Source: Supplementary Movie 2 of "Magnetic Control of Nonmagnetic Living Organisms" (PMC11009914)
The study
The authors suspend living, nonmagnetic organisms, mainly wild-type (N2) C. elegans, in a water-based fluid containing about 0.5% by volume magnetic iron oxide (Fe3O4) nanoparticles. They expose them to uniform or gradient magnetic fields and measure orientation and position.

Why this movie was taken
It belongs to the gradient-field experiments. Worms in the nanoparticle fluid are in a 4.5 mm × 4.5 mm microfluidic chamber about 80 µm thick, with a permanent bar magnet supplying the gradient (about 60 to 14 kA/m across the chamber). The imaging appears to be bright-field, single panel, with no fluorescent marker; the nanoparticle fluid itself can be opaque. A title card comes first. The arrow labelled ∇H marks the applied gradient; the magnet's side and the worms' larval stage are not stated for this movie, and whether the gradient changes during it is unsure. Playback is 12 times real time; no clock is visible in the frames supplied. Scale bar 500 µm.

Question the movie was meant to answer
Does a magnetic field gradient affect where the worms are in the chamber, and if so, how and how quickly?

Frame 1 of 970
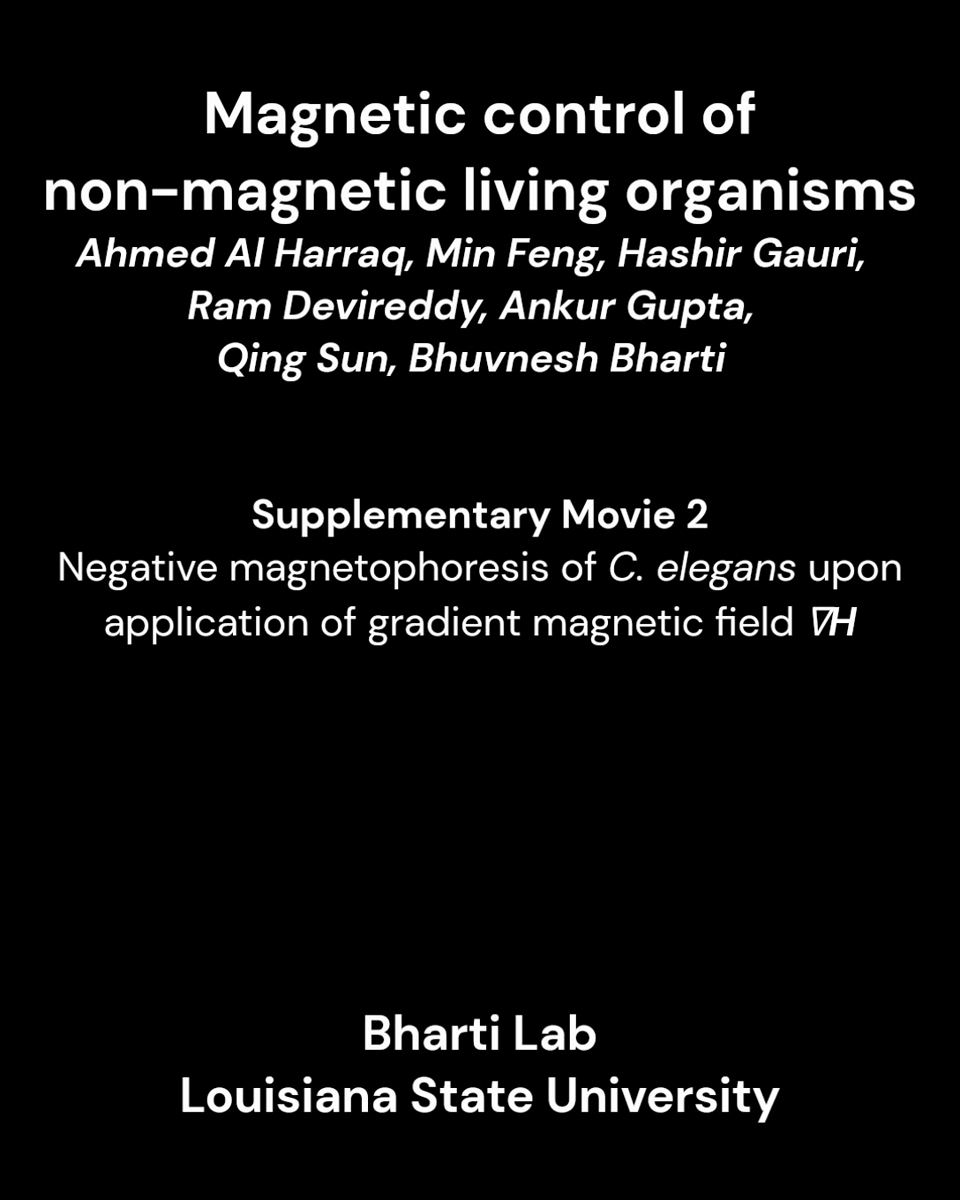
The system is a group of living *C. elegans* suspended in a magnetic nanoparticle fluid. Each worm is a pressurised, cuticle-covered tube that swims by alternately contracting its dorsal and ventral body-wall muscles under motor-neuron control. In a chamber about 80 µm thick, the worms bend and travel mostly in one plane, and without a bias their swimming should spread them through the available space.

The worm's watery tissue is almost nonmagnetic, so in this fluid its body acts as a magnetic hole. A field gradient pulls the surrounding Fe3O4 particles toward stronger field, and the displaced fluid should push the worm toward weaker field. That push grows with body volume and is opposed by viscous drag, wall contact and the worm's own propulsion. The experiment asks whether it can redistribute active animals, and how quickly. Steering by the worm's sensory neurons, bulk fluid flow or particle build-up could also shift worms, and swallowed particles could weaken the magnetic contrast.

No worms are visible yet, so their starting positions, posture and activity are unknown. This frame is a title card announcing "negative magnetophoresis", movement toward weaker field; that is the authors' conclusion, which the coming frames must support.

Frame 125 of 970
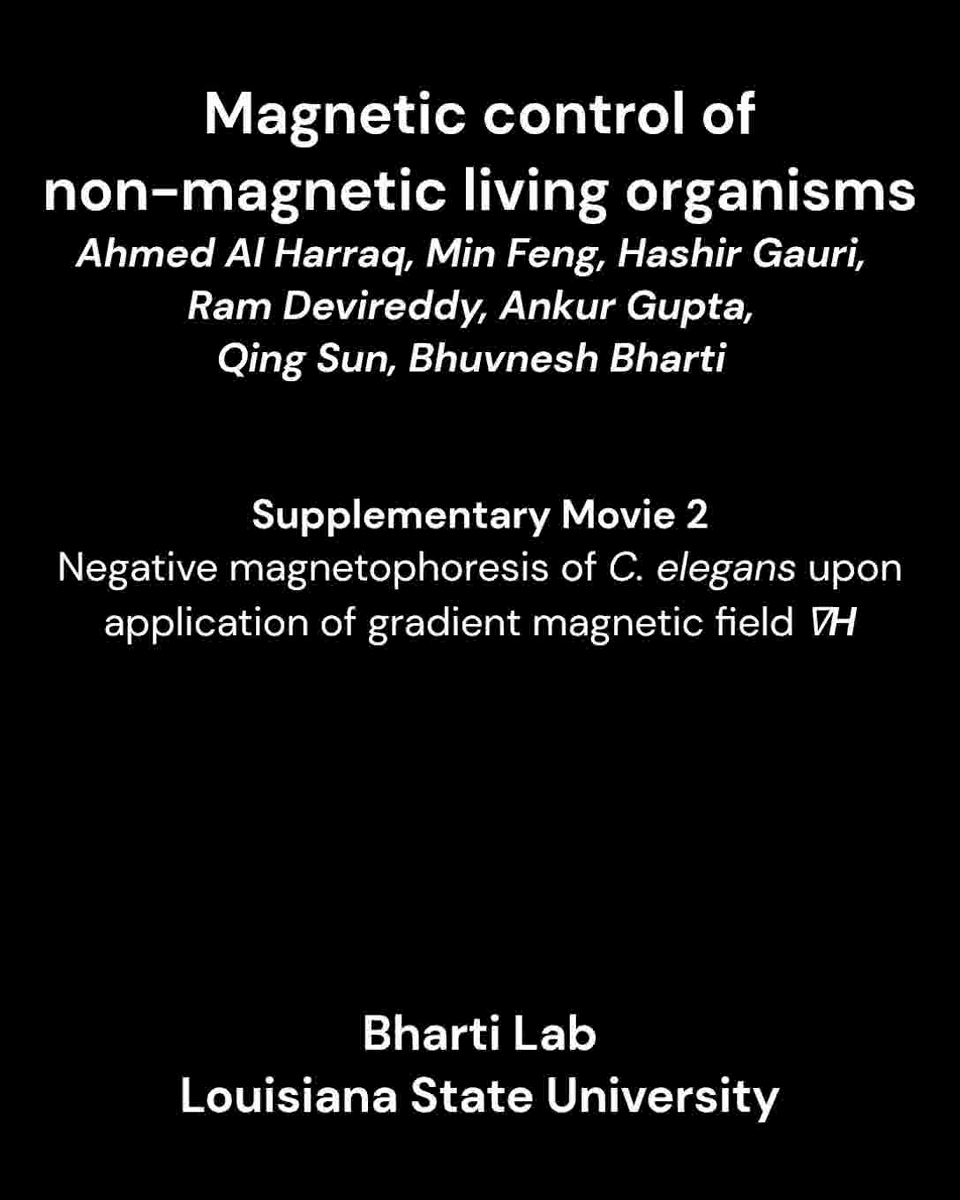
The worms are still out of view: the title card holds through this whole interval, so nothing can yet be said about their swimming, posture or place in the chamber. These frames should not be counted as exposure time, because the card does not record how long the animals have been in the gradient or whether it is already on.

That matters for the first view of the chamber. If the worms already lie toward one side, the gradient may have acted before recording began, or they may have been loaded unevenly; an even spread would give a cleaner baseline. The test of a magnetic push will then be whether worms drift in a shared direction whichever way their heads point, since self-propulsion alone would carry each animal along its own body axis.

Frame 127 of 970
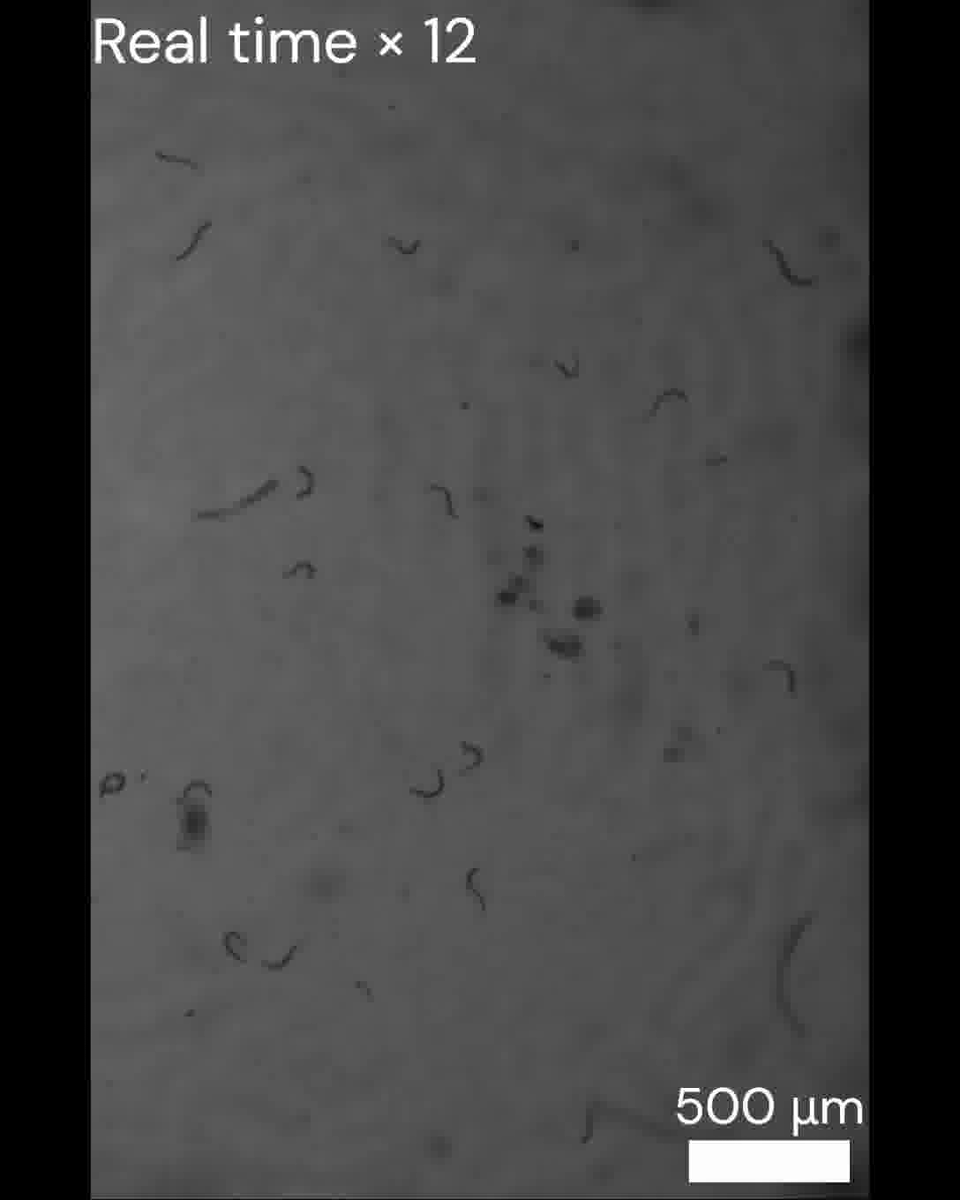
The worms are scattered through the visible part of the chamber with no clear crowding toward one side. About twenty lie at mixed angles, a reasonable baseline for the gradient test. No ∇H arrow is shown yet, though that alone does not prove the field is off. Most are bent into C or shallow S shapes and one is looped, as expected if dorsal and ventral muscles contract in turn to swim, but a single view cannot confirm movement.

By the scale bar, most are roughly 150–250 µm long, probably L1 larvae; a few are clearly longer and thicker, probably later larvae. Such small larvae have room to tilt within 80 µm, so my earlier note overstated their confinement to one plane.

Size offers a test: magnetic push grows with volume but drag mainly with length, so thicker worms should drift faster. The dark clumps, perhaps aggregated particles or debris, may help reveal bulk flow.

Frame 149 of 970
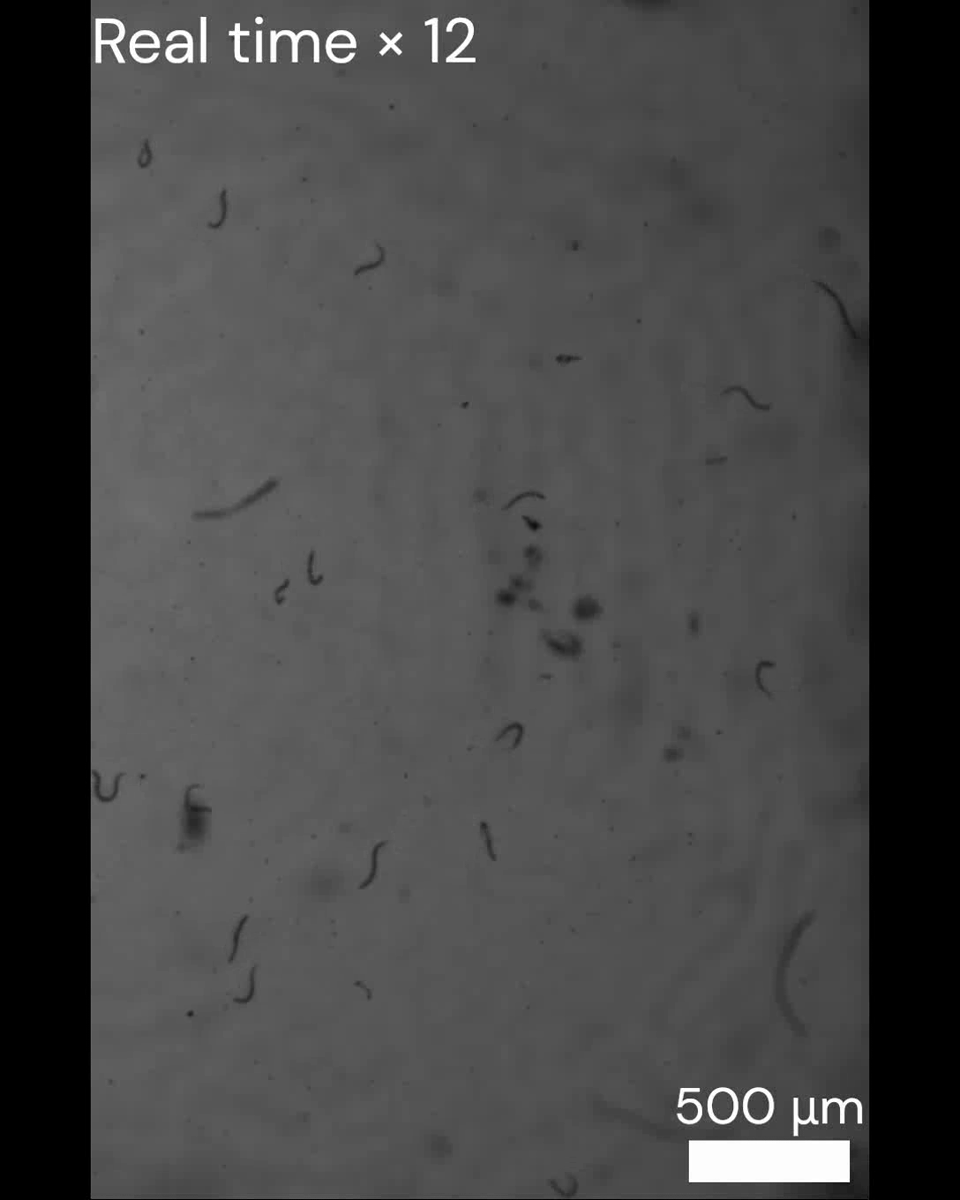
The small worms are alive and swimming, and their own propulsion dominates where they go. Each one switches between C, S and tight loop shapes, as expected when dorsal and ventral muscles contract in alternation, so the nanoparticle fluid has not paralysed them. Speed-up prevents a stroke count.

Several worms travel about a body length or more, up to roughly 300 µm, but neighbours go in different directions, while others flex with little net progress. One bends repeatedly beside a dark clump without leaving it, probably snagged. This mixed dispersal gives no sign of a common magnetic push: the gradient may be absent, or its drift too slow to show over swimming.

The dark clumps stay put; they may be stuck to a wall, so they cannot exclude bulk flow. The two thickest worm-like bodies at mid-chamber and lower down hold both shape and place, so they are probably dead, stuck or debris, which weakens my proposed size test.

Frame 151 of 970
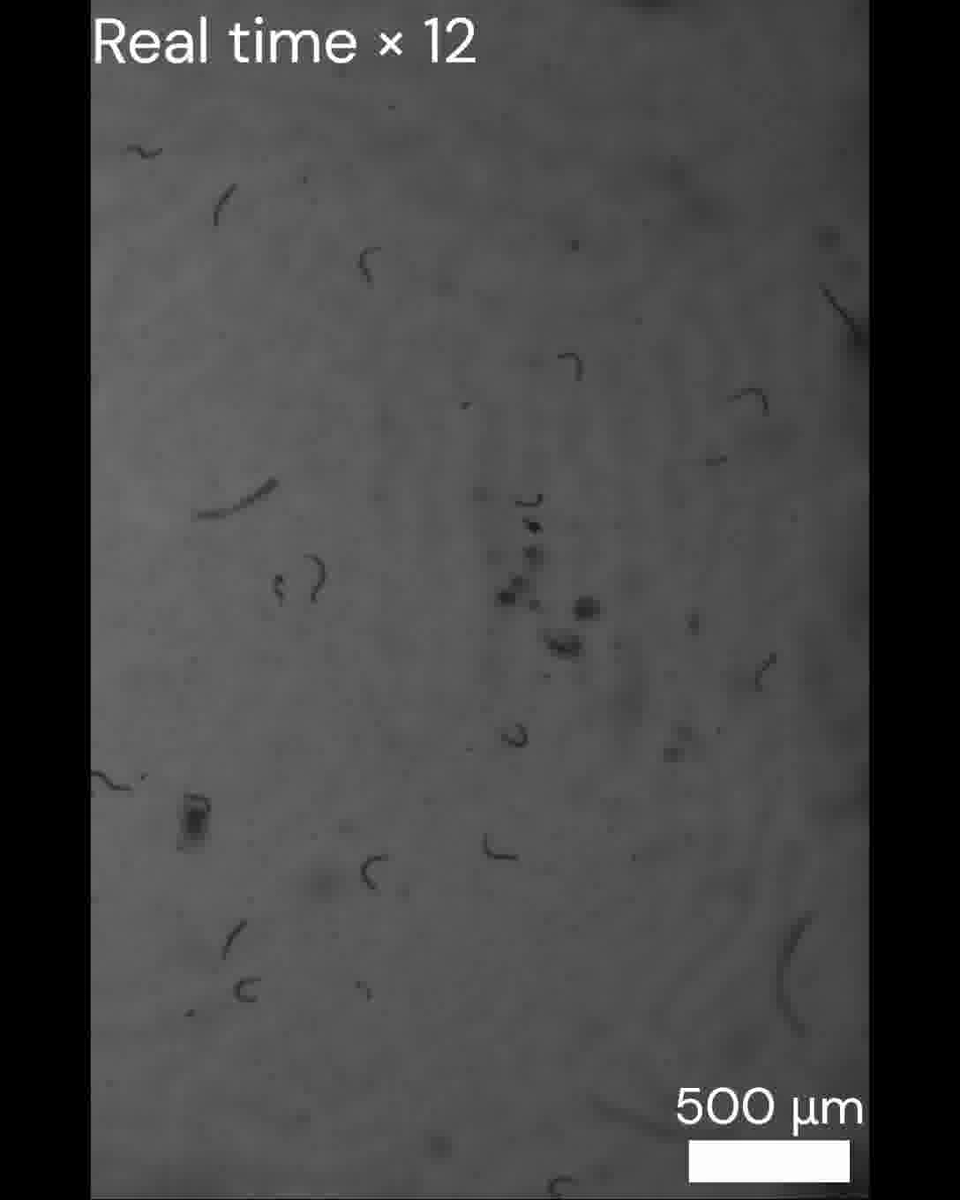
The worms are still swimming by reshaping their bodies, and over this very short interval they gain almost no ground. Most reverse or redistribute their bends: an S becomes a C, a nearly straight animal folds into an L, and the looped worm near the top opens into a wave. Yet their body centres shift only a fraction of a body length. At this scale viscosity overwhelms inertia, so a worm stops when its stroke stops, and each stroke probably yields only a small step.

Near the upper middle, one worm changes from a short, dark dash to a longer hook; it may have been tilted or tightly folded, fitting the room these larvae have to tilt.

The worm at the dark clump still flexes without leaving, and the two thick bodies remain rigid. There is no shared drift, but this interval is too brief to rule out a slow magnetic push.

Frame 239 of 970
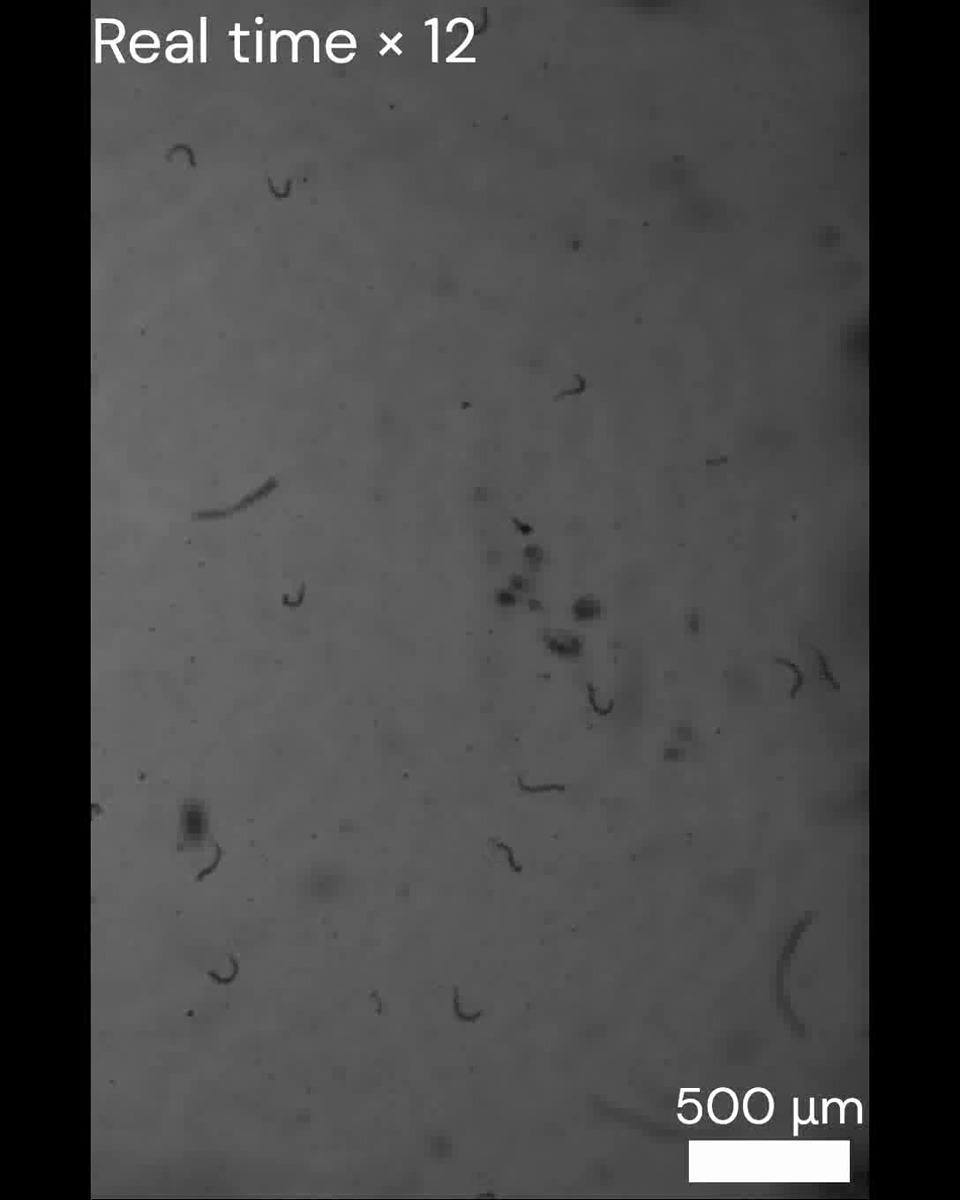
The worms now split into travellers and animals that swim almost in place, so the strokes that gained little ground earlier add up to long trips only in some. A worm beginning beside the central clumps and another from mid-chamber each cover about 1 mm toward the lower right. Others head up, down or left, and several leave the view, so fewer remain. Rightward trips outnumber leftward ones, but the sample is small.

At least five worms keep bending yet finish within about a body length of where they began, probably because a biased bend or frequent reversals cancel their thrust. They are useful drift probes, since a magnetic push should carry them whatever their stroke. They show no shared shift, so any push here is weak or absent, and the rightward trips look self-propelled.

The worm at the lower-left clump now lies just beyond it, so if it was snagged, as I suggested, the hold was temporary. The thick bodies remain rigid.

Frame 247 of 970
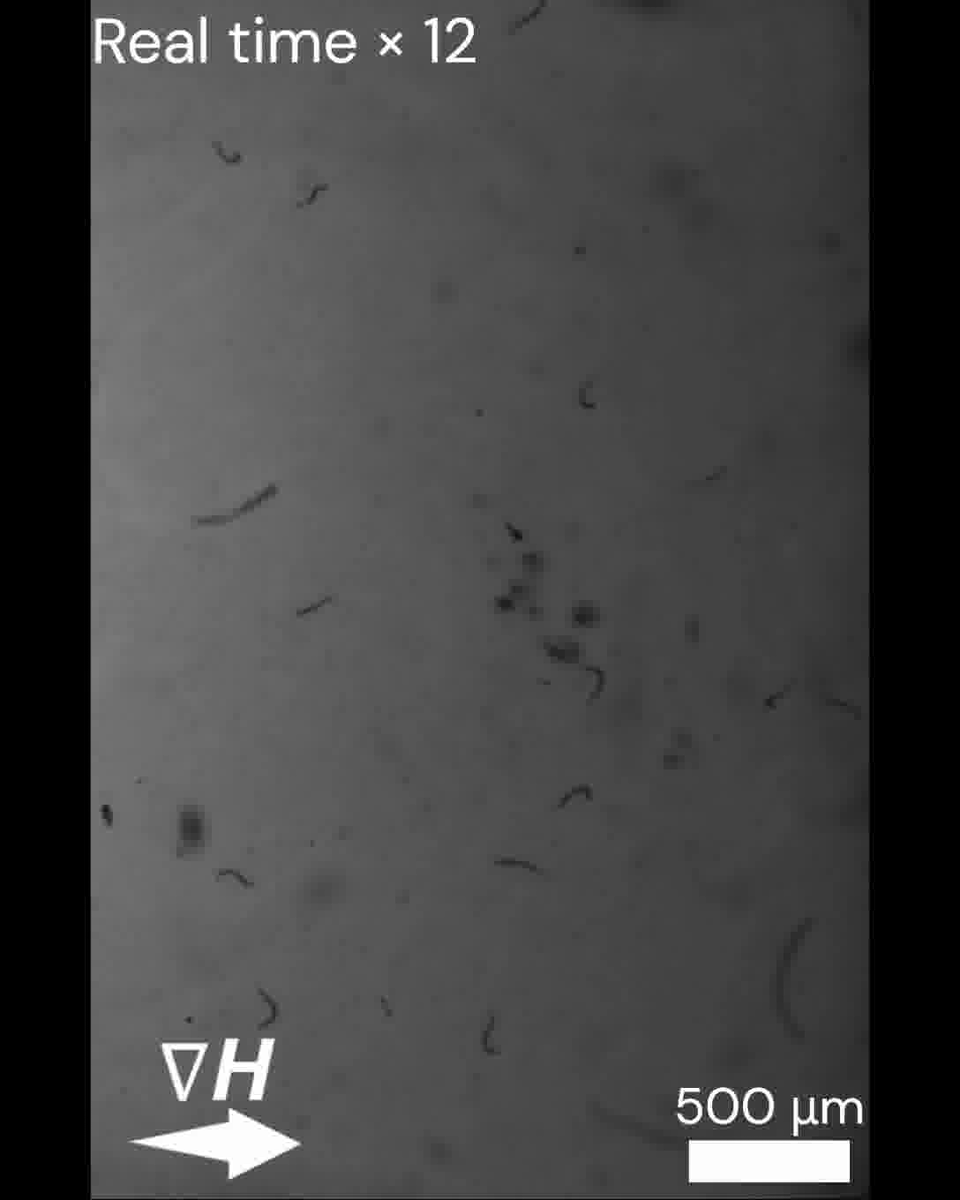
Most of the free-swimming worms shift together for the first time, right as the ∇H arrow appears. Worms in the left half and lower middle move toward the arrowhead, some by about 100–140 µm, while they bend in different ways. Much of this shift comes as a brief jump just after the arrow appears, then slows. Those near the right side move little or in mixed directions.

Independent swimmers would hardly jump together, so an outside force probably carried them. It is not yet clear evidence of negative magnetophoresis: if the arrow points toward stronger field, as is conventional, the expected push is the other way. At least one small speck also moves toward the arrowhead, so a pulse of fluid drawn toward the magnet is plausible. The clumps and thick bodies do not follow, supporting wall attachment.

The fluid is now lighter on the left and darker on the right, perhaps from nanoparticle redistribution, though the magnet may simply alter the lighting. Continued bending shows the worms remain active.

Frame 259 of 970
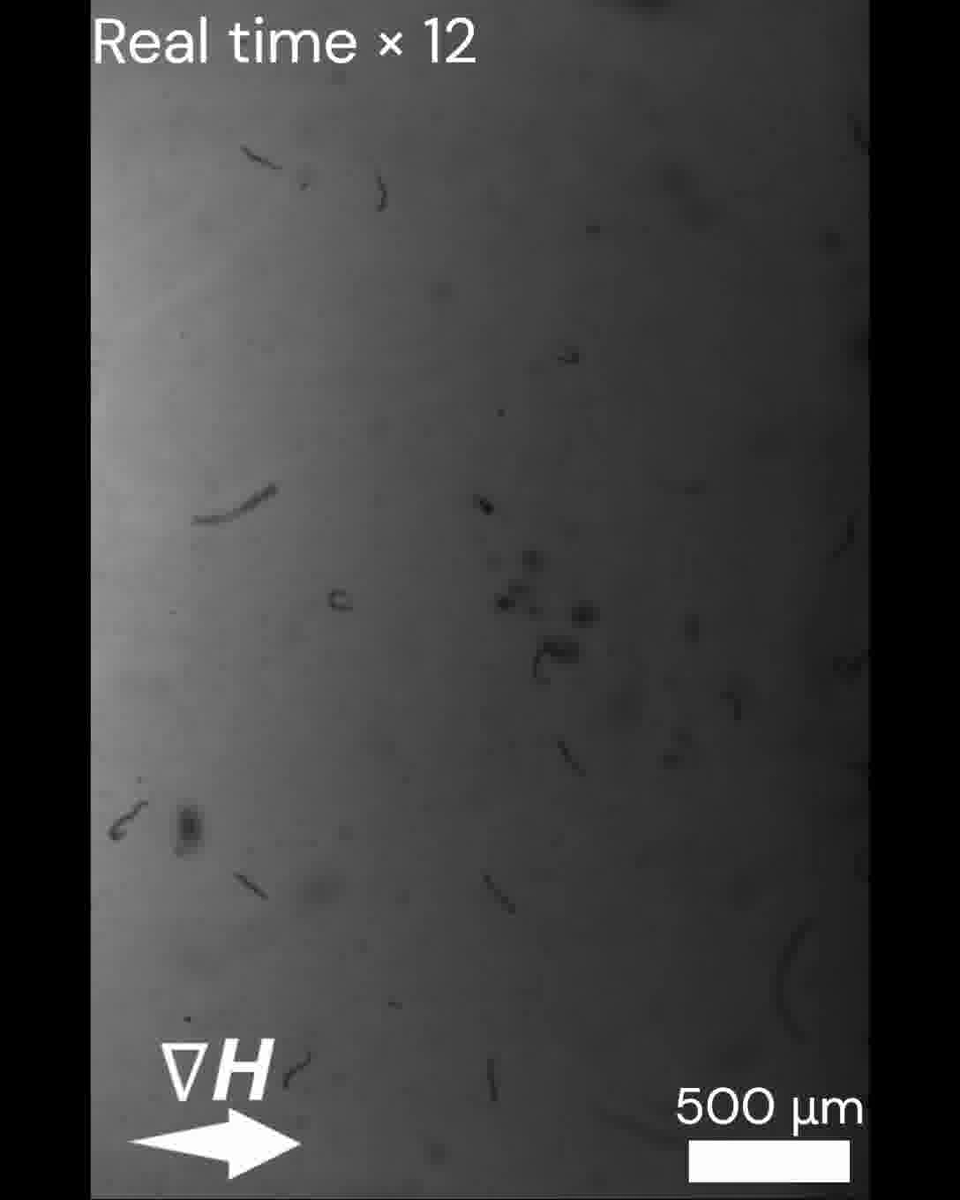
The shared shift of worms toward the arrowhead has broken up into opposing drifts. Most worms in the left third still move with the arrow, from about 50 to 200 µm, while several in the middle and right move against it by roughly 70–160 µm, and others mainly up or down. All keep bending, so swimming may explain much of this spread.

A compact dark body above the central clumps also moves steadily against the arrow, over 100 µm, without obvious bending. If it is nonmagnetic debris, that is the direction expected of a magnetic push toward weaker field, but it could be a tightly folded worm. A smaller speck nearby drifts the other way by about 65 µm, together with the left-hand worms, so fluid moving toward the arrowhead probably still competes with any push.

The right side darkens further as the left brightens, but not gradually: nearly all of the change comes quickly, in the second half of the interval. That is probably too fast for nanoparticles migrating singly across the view. A bodily shift of fluid toward stronger field, or a magnet still being positioned and shading the view, fits better. Lasting magnetophoresis is not yet established.

